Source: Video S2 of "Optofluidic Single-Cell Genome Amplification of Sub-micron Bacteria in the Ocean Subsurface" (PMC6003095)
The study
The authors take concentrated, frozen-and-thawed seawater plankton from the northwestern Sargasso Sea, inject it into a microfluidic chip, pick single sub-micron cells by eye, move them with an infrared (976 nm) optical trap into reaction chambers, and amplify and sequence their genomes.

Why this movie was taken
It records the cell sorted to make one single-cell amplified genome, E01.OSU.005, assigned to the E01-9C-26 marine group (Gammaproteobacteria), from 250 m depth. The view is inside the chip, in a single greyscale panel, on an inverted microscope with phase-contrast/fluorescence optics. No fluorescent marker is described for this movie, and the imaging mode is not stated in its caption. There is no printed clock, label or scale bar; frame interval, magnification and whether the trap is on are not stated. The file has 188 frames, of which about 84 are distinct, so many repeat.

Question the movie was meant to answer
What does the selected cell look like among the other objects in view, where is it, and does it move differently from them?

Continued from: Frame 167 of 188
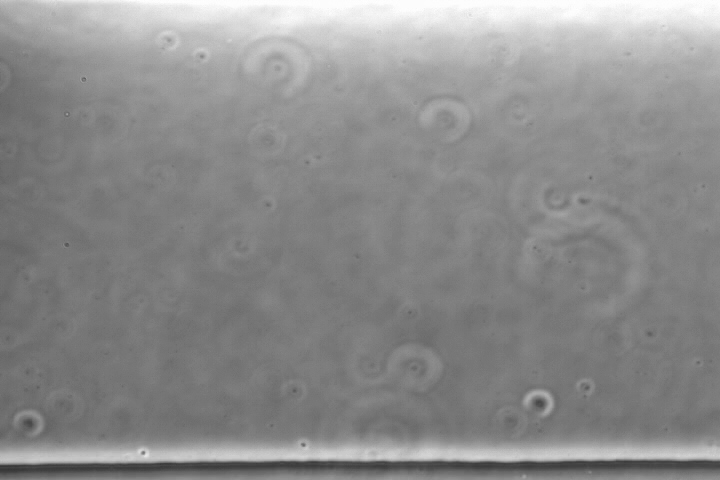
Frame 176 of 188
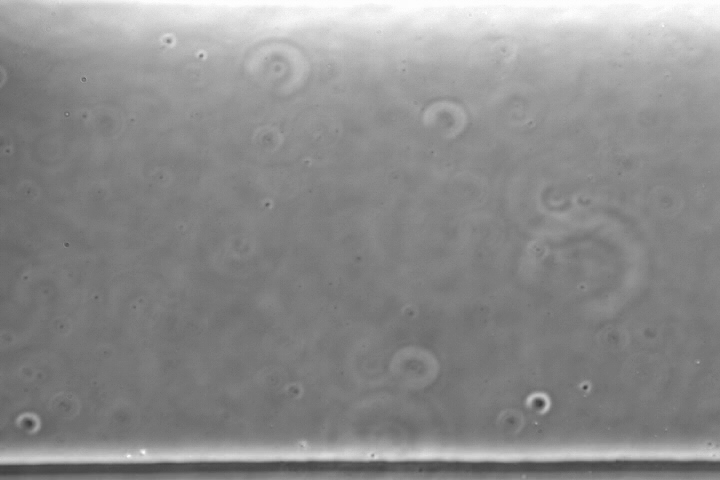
The candidate cell jitters by small steps in mid-channel, toward the wall and back, and becomes the darkest it has been since early in the movie before weakening again as the focus changes. Its neighbours stay fixed, so these are again Brownian-sized steps of a free particle close to the viewed plane. There is no flow or trap-driven transport.

The viewed layer shifts late in the interval. The small ringed particle near the wall tightens around a dark core and a ringed particle on the far side of the channel sharpens, while the dark dot beside the large broad ring and one at the wall edge fade. All keep their sideways places, so this is refocusing past fixed particles.

Many faint specks appear together in open channel. They lie in the same places as specks seen in the first images, when nearly the same layer was in view, so they have not wandered in the meantime. They are therefore bound to a surface rather than freely suspended, and the candidate remains the only particle seen to move on its own.

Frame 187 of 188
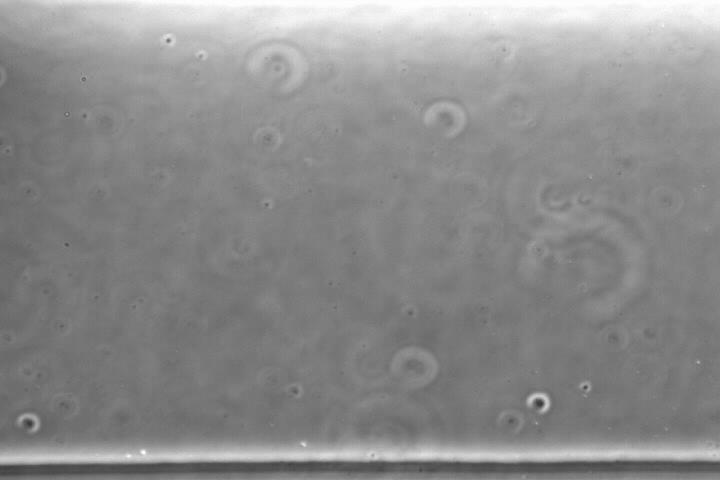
The candidate cell ends still free and still wandering. It moves more than its own width along the channel and then steps back from the wall, while every other particle holds its place. Nearly all of this comes after the focus has settled, so it is the particle's own motion. It fades from a small dark smudge to a weaker dot but remains visible to the end. Since the focus is steady for most of the interval, part of that fading is probably diffusion in depth, and neither lysis nor capture is shown.

The dot inside the large broad ring loses its dark core early and becomes a pale ring, while a compact dot toward the far side and one at the wall edge soften; all keep their sideways places, so the viewed layer moved once more at the start.

Across the movie, one particle at the centre of the field was motionless in the first images and then wandered sideways and in depth among fixed neighbours. That is what a trapped and then released sub-micron cell would do, but it does not show that the cell is alive, nor does it reveal its taxonomic group.

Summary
A thawed suspension of 250 m plankton lies in a chip channel. Sub-micron cells bend so little light that each is visible only in a thin layer, and water molecules jostle any that are free. Only frame numbers are known, so speeds cannot be given.

One small dark speck at the centre of the field behaves unlike everything else. It is motionless over frames 1–15, to within a few hundredths of its own width. At frame 17 the whole field jolts slightly and the speck begins to wander, typically by half its width between distinct images. It moves toward the wall by 32, away by 42, along the channel over 84–96, toward the wall again by 120 and 143, and back by 165. It can be followed to frame 187. At steady focus its contrast reverses around 48–50, 147 and 162–165, so it also diffuses in depth. The net track fits a random walk; no sustained swimming or long-distance transport is visible.

Every other particle that can be detected keeps its place. Their repeated sharpening and blurring, as at frames 32, 45, 53 and 120, comes from refocusing, so most are probably stuck to the chip; a few that do not follow even the shared jolt are dirt in the optics.

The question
The movie answers it well. The selected cell is very probably the compact, faint speck without visible internal structure at the centre of the view; the companion movies' captions place the sorted cell there and identify it by Brownian motion. It moves differently from its neighbours: it is the only particle seen to wander. Frames 1–15 against 17–32 show the onset of motion, and frames 45 and 137, with matching focus, differ detectably only in its place.

Its identity through the fadings is secure, because it is tracked in every distinct image. The movie does not show that it is alive, that it is E01.OSU.005 rather than detritus, or its later transport to a chamber.

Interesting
1. The cell may be held by the trap at the start and then released. It is pinned, then abruptly free, and in two companion movies the target is also pinned at nearly the same place in the view and starts wandering with a similar jolt of the field. Letting a cell go would show the operator that it diffuses and is not stuck. My confidence is fairly high, but the laser's state is not recorded and detachment from a surface is possible. A record of laser power against frame would settle it.

2. Apart from this one, no particle moves on its own in any layer viewed. Many therefore seem bound to chip surfaces, and the faint specks at frame 176 sit where they sat at frame 1. If some are cells, sticking could leave certain lineages unavailable for picking. I am confident that they are fixed, but not that they are cells. DNA staining, gentle flow and comparison of coated with uncoated chips would test it.

3. Having only one free particle in view would lower the chance that a second cell is carried into the chamber with the first. The movie cannot exclude free DNA or particles too small to see, and cells at depths not viewed would be missed. My confidence is moderate. Timed depth scans with a DNA stain around the picked cell, and amplification of fluid taken without a cell, would test it.

